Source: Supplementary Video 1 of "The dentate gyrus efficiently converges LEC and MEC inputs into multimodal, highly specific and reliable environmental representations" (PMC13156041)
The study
The authors use two-photon calcium imaging in head-fixed mice running on a ball through familiar and novel 4-m virtual environments over five days. They record axons arriving in the dentate gyrus from the lateral (LEC) or medial entorhinal cortex, and, in other mice, dentate granule cells, to compare the information each carries.

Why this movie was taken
It is an example of the raw recordings of LEC axons in the outer molecular layer of the dentate gyrus, in a living C57BL/6J mouse navigating a virtual environment. LEC neurons were infected with a virus (AAV1-hSynapsin1-axon-GCaMP6s) giving an axon-enriched calcium sensor (green, brighter when calcium rises). Rhodamine B, injected intraperitoneally, labels blood vessels (red) and helps find the same field each day. Single panel, one imaging plane, seen through a window over the hippocampus. Recordings were made at 15.5 frames per second; playback speed and any frame averaging are not stated. No clock or scale bar is visible in the frames supplied; the day and environment are not stated.

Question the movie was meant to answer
What calcium activity can be seen in individual LEC axons while the mouse navigates, and where and when in the field does it occur?

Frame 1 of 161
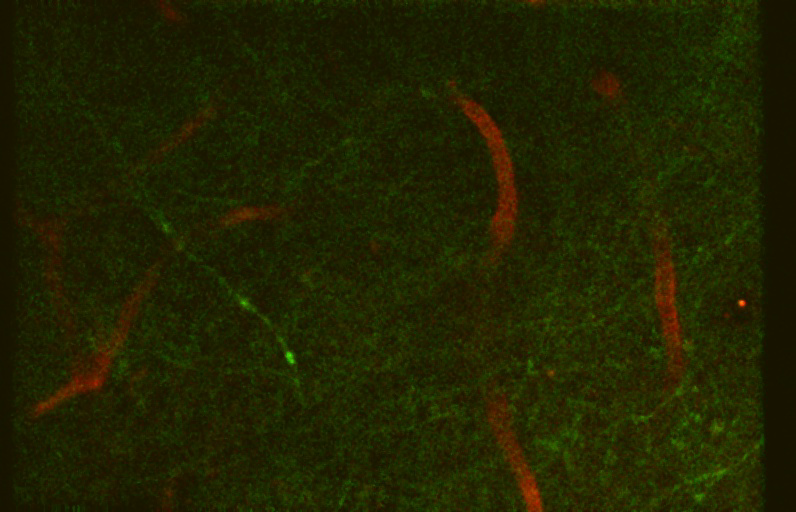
Layer II neurons of the lateral entorhinal cortex send perforant-path axons into the outer molecular layer of the dentate gyrus, where their boutons release glutamate onto the distal dendrites of granule cells. Each spike opens voltage-gated calcium channels along the axon and its boutons. GCaMP6s binds the incoming calcium and brightens within a fraction of a second, then fades over a second or more, so it reports bursts better than single spikes. In other work, LEC axons carry information about objects, odours and context, with weaker spatial tuning than MEC inputs. The recording asks which axons fire, and when, as the mouse navigates.

At the start, most of the labelled axons appear quiet, forming only a dim mesh of fine fibres and puncta. One axon stands out: it crosses near a capillary and carries bright swellings, probably en passant boutons, strung along a thin shaft. Fainter fibres also show beyond the vessels on the opposite side of the field. A single frame cannot separate raised calcium from heavy sensor expression; a later fall in brightness would favour activity. Rhodamine B fills the capillaries, which appear as broken segments because they pass in and out of the thin optical plane.

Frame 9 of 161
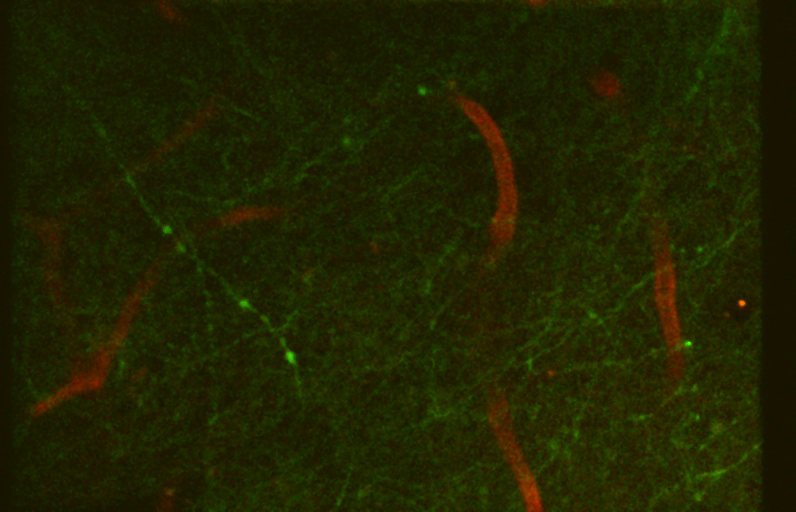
Several LEC axons probably raise their calcium over these few frames. The clearest is a bouton-like swelling beside the far capillary, which starts barely brighter than its surroundings and gains about fivefold, becoming one of the brightest spots in the field. A change this large beside a vessel that keeps its outline suits calcium entry better than movement. The bouton near the end of the curved vessel more than doubles, and a fine strand heading toward it from the short vessel segment beside the beaded axon becomes traceable, so the two may belong to one active axon. A long fibre crossing the far capillary also emerges, but falling image noise helps here: each frame is apparently a running average of about seven images, complete only after the first few frames. Abrupt onsets will therefore look gradual.

The beaded axon now shows more of its shaft and further swellings where it passes the capillary, while its brightest bouton stays bright. Spikes invading the whole axon could produce this, with boutons brightest because they hold more sensor and have more calcium entry per spike. The vessels barely move, which argues against a large focus change, but a slight axial shift could still reveal thin axons. No clear decay of the beaded axon has yet separated sustained activity from strong expression.

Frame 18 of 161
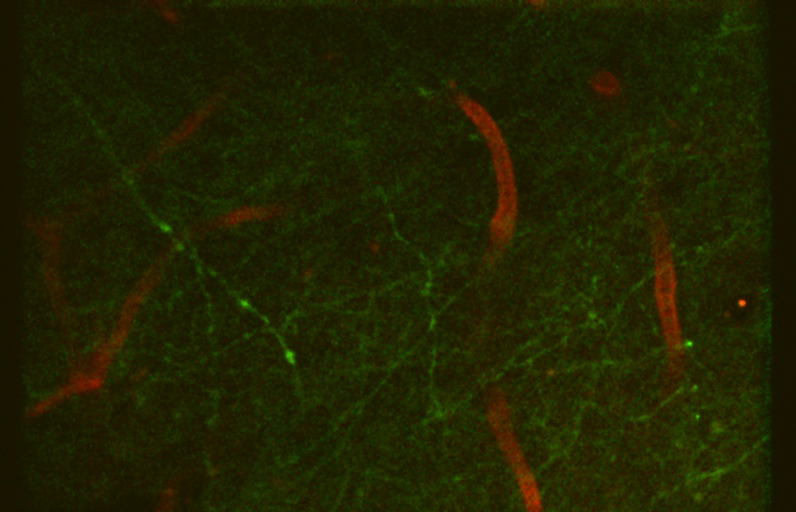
A second LEC axon has probably joined in. A branching fibre between the beaded axon and the curved vessel, faint at the last note, fills in with its varicosities and is still bright at the end. It needs about ten frames in all to reach its peak, but because frames are averaged the onset of firing may have been sharper. Its shaft and swellings appear almost together, as expected if spikes invade the arbor and calcium enters along its length. In the last few frames a small forked process near the far capillary also begins to brighten.

Other axons go the opposite way. The bouton at the end of the curved vessel loses about half its brightness, and the strand that had emerged with it fades too, as expected if one axon stopped firing and its calcium was cleared. The bouton beside the far capillary stays at its peak. Such opposing changes would fit separate axons firing at different times, with GCaMP6s decay outlasting the spikes. The beaded axon's largest boutons change by only about a tenth, no more than their ordinary scatter, so they give no sign of a calcium decay.

However, an oblique capillary near the beaded axon becomes clearer, so a small axial shift may contribute to these gains and losses; this weakens my earlier argument from vessel stability.

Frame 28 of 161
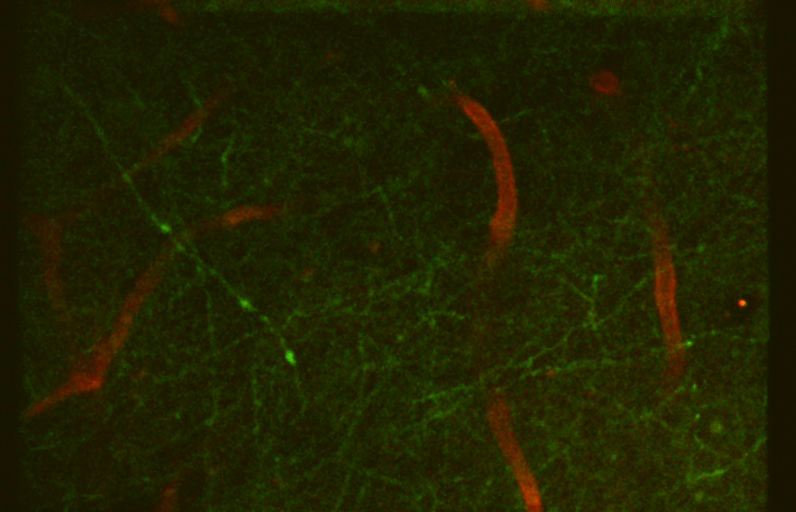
LEC input to this patch seems to pass from one set of axons to another, though movement of the tissue probably accounts for part of it. The branching fibre that lit up earlier loses its shaft and varicosities over several frames, as expected if its spiking stopped and calcium was cleared. The bouton beside the far capillary falls by about a third after its long bright phase, while that vessel does not fade. Early in the interval the small forked process nearby reaches its peak and then stays bright. Later, a beaded fibre on the near side of the lower central vessel and another just above it brighten, along with a short fibre near the oblique capillary, and a thin beaded fibre emerges beyond the far capillary.

The staggered onsets favour separate axons firing at different times over one uniform change. But the oblique capillary is cut at a slightly different extent, the beaded axon's far shaft shifts slightly, and a widening strip at the frame edge suggests motion correction. Thin axons could therefore be entering or leaving the plane. The beaded axon's main boutons stay bright without rise or decay; strong sensor expression or sustained firing both remain possible.

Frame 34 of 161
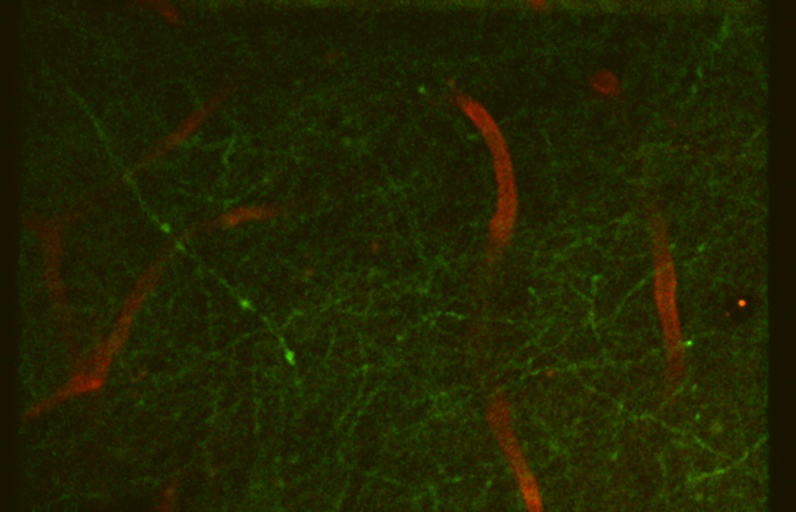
The LEC bouton beside the far capillary probably receives a second burst of spikes. Having dimmed by about a third, it turns round within a few frames and recovers most of its peak brightness, while the vessel next to it stays the same. A return from a partial decay in one terminal fits new calcium entry on top of a signal that had not fully cleared. The curved beaded fibre between the main beaded axon and the central vessel also keeps brightening, a thin fibre below the far capillary becomes easier to follow toward the field edge, and the small forked process persists. The branched fibre running from the lower central vessel toward the far capillary meanwhile dims slightly, as expected if its spiking slowed.

A shift in the imaged plane remains an alternative for the thin fibres: the beaded axon's far shaft changes course slightly, a stub crossing the oblique capillary fades although the short fibre beside it stays bright, and a faint round profile beyond the far capillary dims. The beaded axon's large boutons keep their brightness even as nearby thin fibres change. This again leaves strong sensor expression or sustained firing as explanations, without a clear transient to decide between them.

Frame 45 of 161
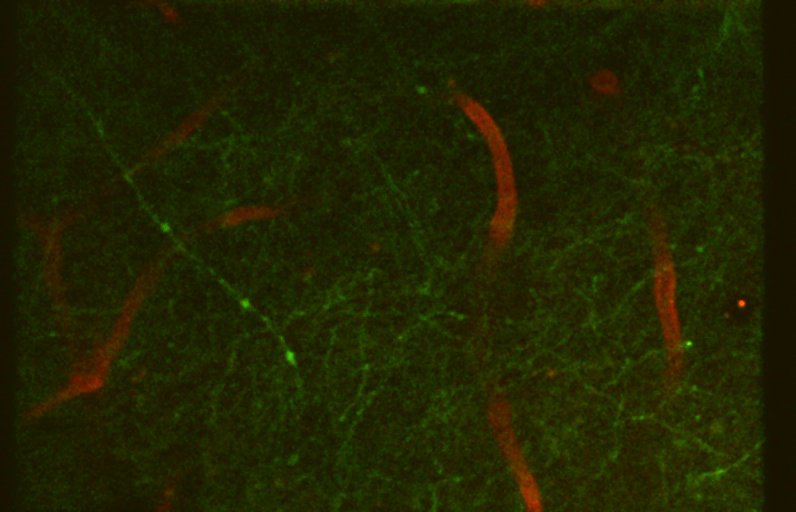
LEC input probably shifts again, with one process falling quiet as others rise. The forked process near the far capillary fades steadily along its stem and tips, though it is still visible at the end. It rose over about ten frames but has now been falling for some twenty, and this fast rise and slow fall suits calcium entry followed by clearance and GCaMP6s decay better than a drift in focus. The bouton beside the far capillary completes its second rise and begins to fall. Meanwhile, a long, thin fibre between the oblique capillary and the curved vessel fills in over the first few frames, peaks about midway and then dims but stays traceable. A beaded fibre between the main axon's end and the lower central vessel stands out late, as does a thin branch below the far capillary.

The beaded axon's largest boutons persist, but the swelling where it meets the capillary fades while the shaft beyond it becomes clearer. Spikes travelling along one axon would not readily produce such opposite changes, so a small axial shift probably contributes here, and perhaps to the other gains and losses. The vessels stay nearly constant, so any such shift is slight.

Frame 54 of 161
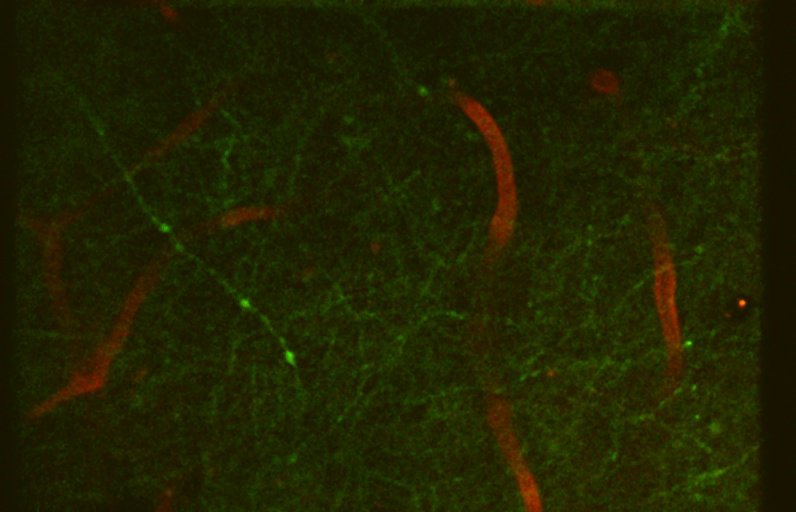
Activity in the LEC axons has probably moved again, this time with gains around the curved vessel and losses nearby. The bouton at the curved vessel's end gains a visible shaft leading away from it over the first few frames. It is therefore probably an en passant bouton on a thin axon, and a calcium rise spreading along that axon would reveal both. About midway, a beaded fibre emerges just above the lower central vessel and stays visible, as do puncta between the two main vessels. The short branched fibre by the oblique capillary, which had dimmed by about a third, brightens again, as renewed firing would produce.

Meanwhile, the long fibre that rose last time fades, as do the beaded fibre near the main axon's end and the branch below the far capillary, and the forked process keeps sinking, all as expected if calcium is being cleared. The main axon's large boutons stay bright, while the swelling at its capillary crossing, lost earlier, returns. That swelling comes and goes while its neighbours on the same axon hold steady, which fits a slight focus shift better than spiking.

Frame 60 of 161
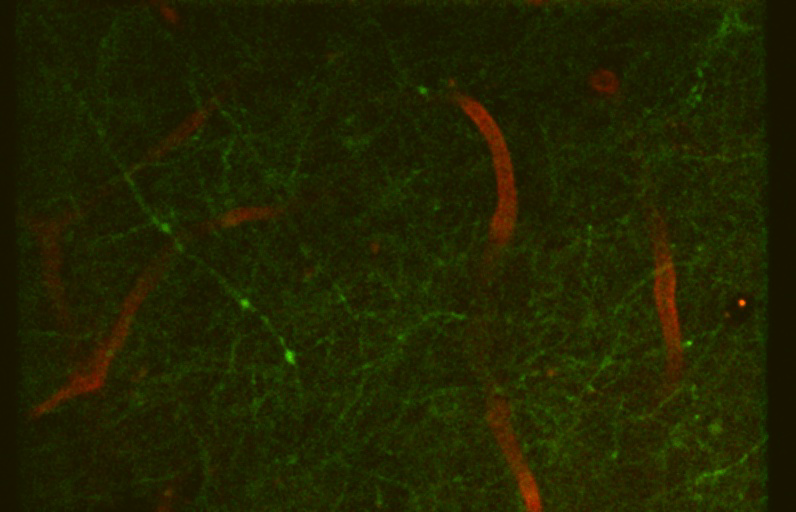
Several LEC axons probably raise their calcium together about midway through this interval while others decline. A branched fibre between the lower central vessel and the far capillary emerges with its varicosities, and a string of puncta beyond the far capillary, toward the field corner, sharpens at about the same time. Both stay visible, as expected if spikes reached those arbors and GCaMP6s held the signal. Meanwhile, the bouton beside the far capillary and the beaded fibre above the lower central vessel dim, consistent with calcium clearance after firing slows.

A thin process also appears beside the main axon's bouton near the capillary. It could be a collateral or simply another axon crossing there. That axon's boutons dim modestly, most clearly the one near the capillary, so this is at best a partial decay. The oblique capillary becomes clearer midway too, so a slight axial shift could account for some of these near-simultaneous changes.

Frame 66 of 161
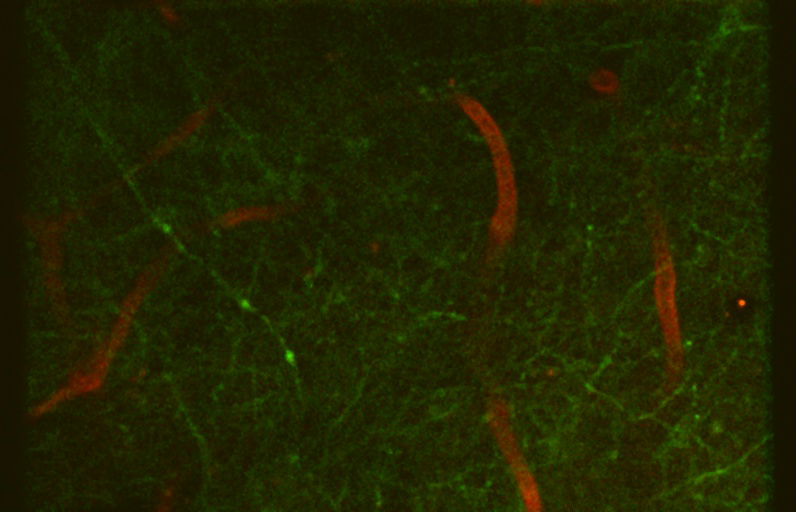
Several LEC axons probably start firing within a few frames of each other, at sites spread across the field. A fibre beyond the near capillary, absent before, fills in along its length by about midway. A V-shaped process between the lower central vessel and the far capillary strengthens at about the same time, a fibre above the lower central vessel reaches its peak, and a long, thin fibre above the curved vessel appears only in the last frames. Near-simultaneous onsets in axons this far apart could reflect one event in the animal's run or surroundings reaching many LEC neurons, but the movie does not show behaviour.

Meanwhile, the branching fibre between the main beaded axon and the lower central vessel loses most of its shaft, leaving a short stretch near the vessel, as expected if calcium is being cleared. The short branched fibre by the oblique capillary loses most of its brightness, and the bouton at the curved vessel's end loses half of its own within the last three frames. That bouton's drop is faster than the decays seen elsewhere, so it more probably left the plane than cleared its calcium.

The main axon's shaft now runs further toward the field corner, while its largest boutons change little. Firing should raise calcium in those boutons too, so the longer shaft more likely reflects a slight focus shift. The wider blank margin beside it points to movement, so some of the other gains and losses may not be activity.

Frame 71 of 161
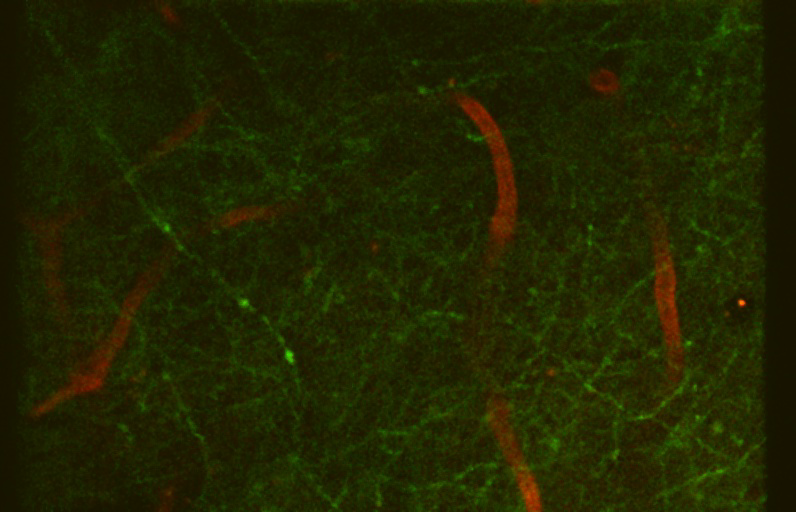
Many LEC axons probably raise their calcium over this interval, and brightness across the field nears one of its highest levels so far. The bouton at the curved vessel's end recovers after its abrupt drop, while the long fibre above it fills in toward the field edge. Their joint rise could mean that they share one spiking axon, though two neighbours firing together would look the same. Beaded fibres beside the lower central vessel become traceable within a few frames, a short process against the curved vessel more than doubles, and a thin process curling round the foot of the far capillary brightens by about half. A thin fibre above the oblique capillary also emerges. The V-shaped process nearby has reached its peak and holds it.

The main axon's shaft toward the field corner first gains and then loses brightness within these few frames, while its large boutons stay bright. A change this brief along the shaft alone suits a slight tilt or focus shift better than calcium, and the blank margin at the opposite edge also widens, so movement probably contributes to some of the gains.

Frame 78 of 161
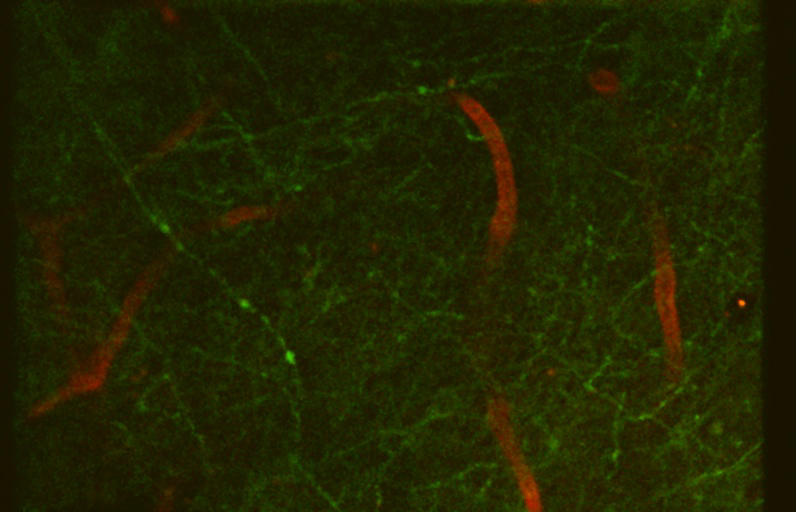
A long LEC axon probably becomes active here. The fibre leading from the curved vessel's end toward the oblique capillary brightens progressively from early in the interval, until its shaft and puncta can be followed across much of the tissue between those vessels. The bouton at the vessel's end lies on this line and brightens with it, which supports my view that it is an en passant bouton. Gradual filling along one path would fit calcium accumulating during repeated spikes, although the frames do not show spikes travelling.

On the other side of the curved vessel, branches near the round vessel profile emerge, while the fibre's far stretch toward the field edge fades. That stretch may therefore belong to another axon or have left the plane. The V-shaped process below the far capillary and the bouton beside that vessel dim, as expected if calcium is being cleared, and a thin fibre above that capillary appears late.

The main axon regains shaft beyond its last large bouton while its large boutons change little, so slight focus movement remains a competing explanation.

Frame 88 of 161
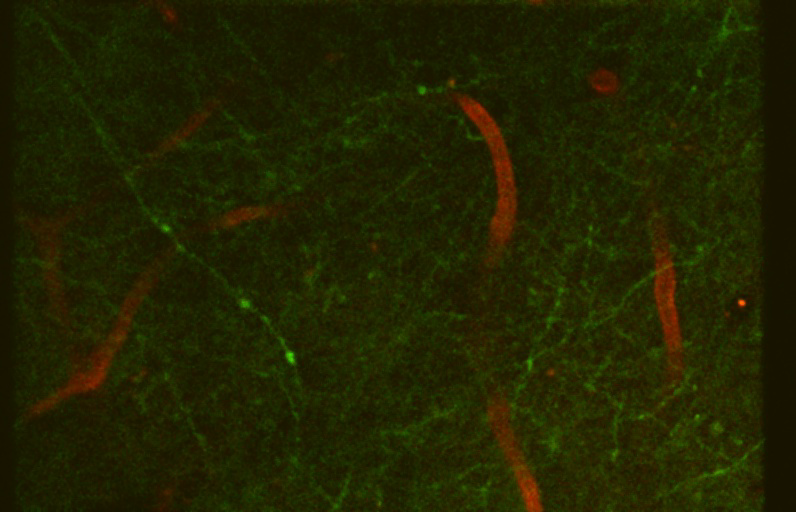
An LEC arbor between the lower central vessel and the far capillary probably becomes active as its neighbours decline. Its branch crossing the far capillary strengthens first. The varicose branch running toward the lower central vessel follows from about midway, and both keep gaining until they appear to converge near that vessel. A fibre on this path faded and re-emerged earlier, so its return fits renewed firing of the same axon, with calcium building over several frames, though a return to the same plane would look similar.

The long fibre between the curved vessel and the oblique capillary loses much of its shaft, and the V-shaped process below the far capillary dims, as expected if calcium is being cleared. The bouton at the curved vessel's end stays bright, perhaps because it holds more sensor than the thin shaft.

The main axon's shaft gains toward the field corner but fades beyond its last large bouton, while its boutons barely change. Opposite changes at its two ends suit a slight tilt or focus shift better than firing.

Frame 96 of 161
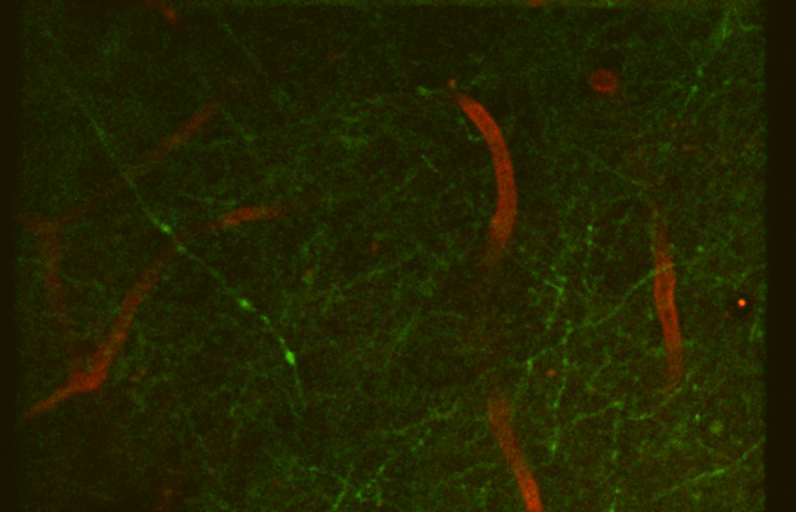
At least one more LEC axon probably becomes active between the curved vessel and the far capillary. A chain of puncta running roughly parallel to that capillary emerges within the first few frames, starting with its lower stretch, and becomes traceable across the patch. Its regular varicosities suggest en passant boutons filling with calcium. A beaded, branching fibre between the main axon's end and the lower central vessel also strengthens, mostly later.

The arbor that rose last time divides: its branch crossing the far capillary persists while the stretch nearest the lower central vessel fades. That weakens my suggestion of a single arbor firing as a unit. The bouton at the curved vessel's end, bright until now, loses nearly half its brightness in the last four frames, although its long fibre had been fading for much longer. So abrupt a drop in a bouton that had stayed bright while its shaft declined is more like movement out of the plane than slow calcium clearance.

The main axon again loses shaft at both ends while its largest boutons stay bright, and one margin changes width, so slight tissue movement still competes with activity.

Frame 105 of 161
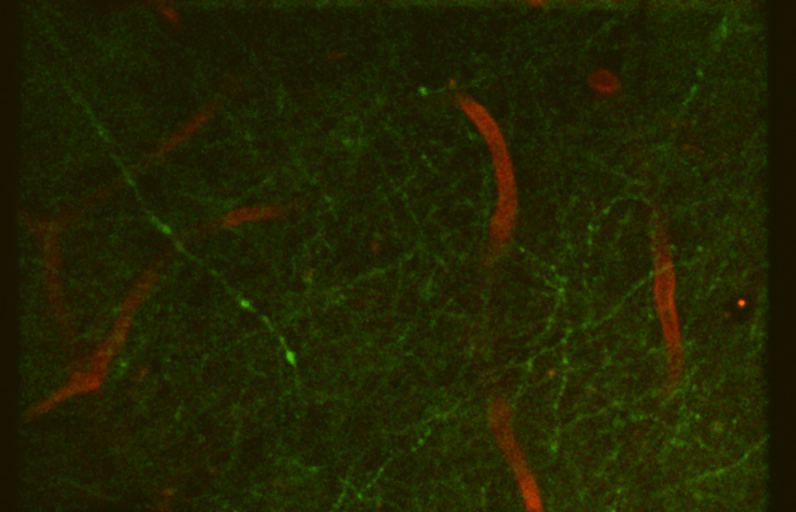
Calcium probably rises in a fresh set of LEC axons at both ends of the field. Beside the near capillary, a bouton-like spot that was invisible comes up about threefold within the first few frames and stays bright. Beside the curved vessel, a beaded fibre leading from that vessel's lower end toward the chain of puncta becomes distinct about midway; because it meets the chain, the two may be branches of one arbor, though crossing axons would look alike. Toward the end, a thin arched process links the chain's upper end to the top of the far capillary.

The bouton at the curved vessel's upper end recovers by midway, while most of its long fibre stays dim. In other work, boutons give larger calcium signals than the shafts beside them (PMC6664352), so a bouton recovering alone could still be firing, but a return to the plane after its abrupt loss would look the same. Meanwhile, a short fibre between the main axon and the central vessels fades, as do branches below the far capillary, consistent with calcium clearance.

The main axon regains shaft toward the field corner while its largest boutons hold steady, and the strip along one field edge brightens. Slight tissue movement therefore still competes with firing as the cause of some changes.

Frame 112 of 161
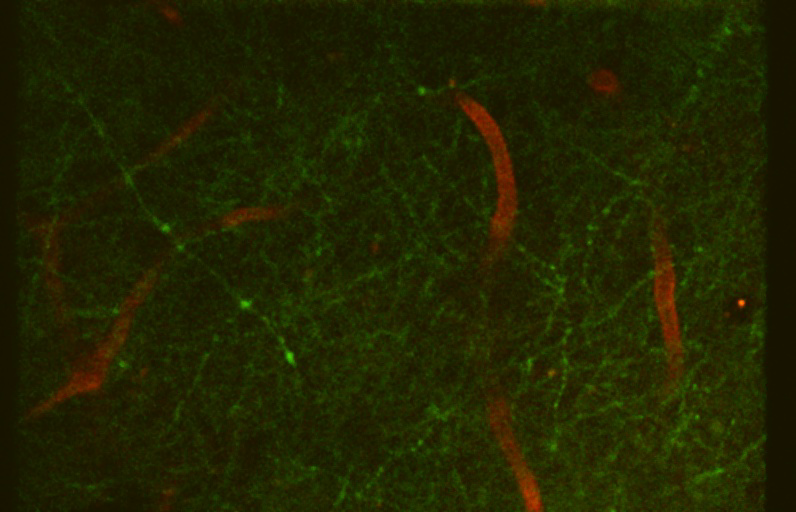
LEC axons probably become active at several sites, the strongest beside the near capillary. A short horizontal fibre there, ending in a varicosity close to the spot that lit up last time, almost triples in the later frames. At the far capillary, a thin, straight fibre running toward its top emerges about midway and stays visible. The arched process that reaches nearly the same point keeps its brightness, and its puncta remain distinct next to the chain. Two fibres meeting there are thus bright together, and the frames do not show whether they join or cross. The branch crossing the capillary dims only slightly.

Between the oblique capillary and the curved vessel a few puncta and a fine mesh gain, including a thin fibre on nearly the same path as one that was bright about seventy frames ago, which would fit the same axon firing again. The main axon's shaft thins while its largest boutons stay bright and a swelling at its capillary crossing strengthens. Such uneven change within one axon, along with a narrower strip at the field edge, again suggests slight tissue movement, so I cannot assign every gain to spiking.

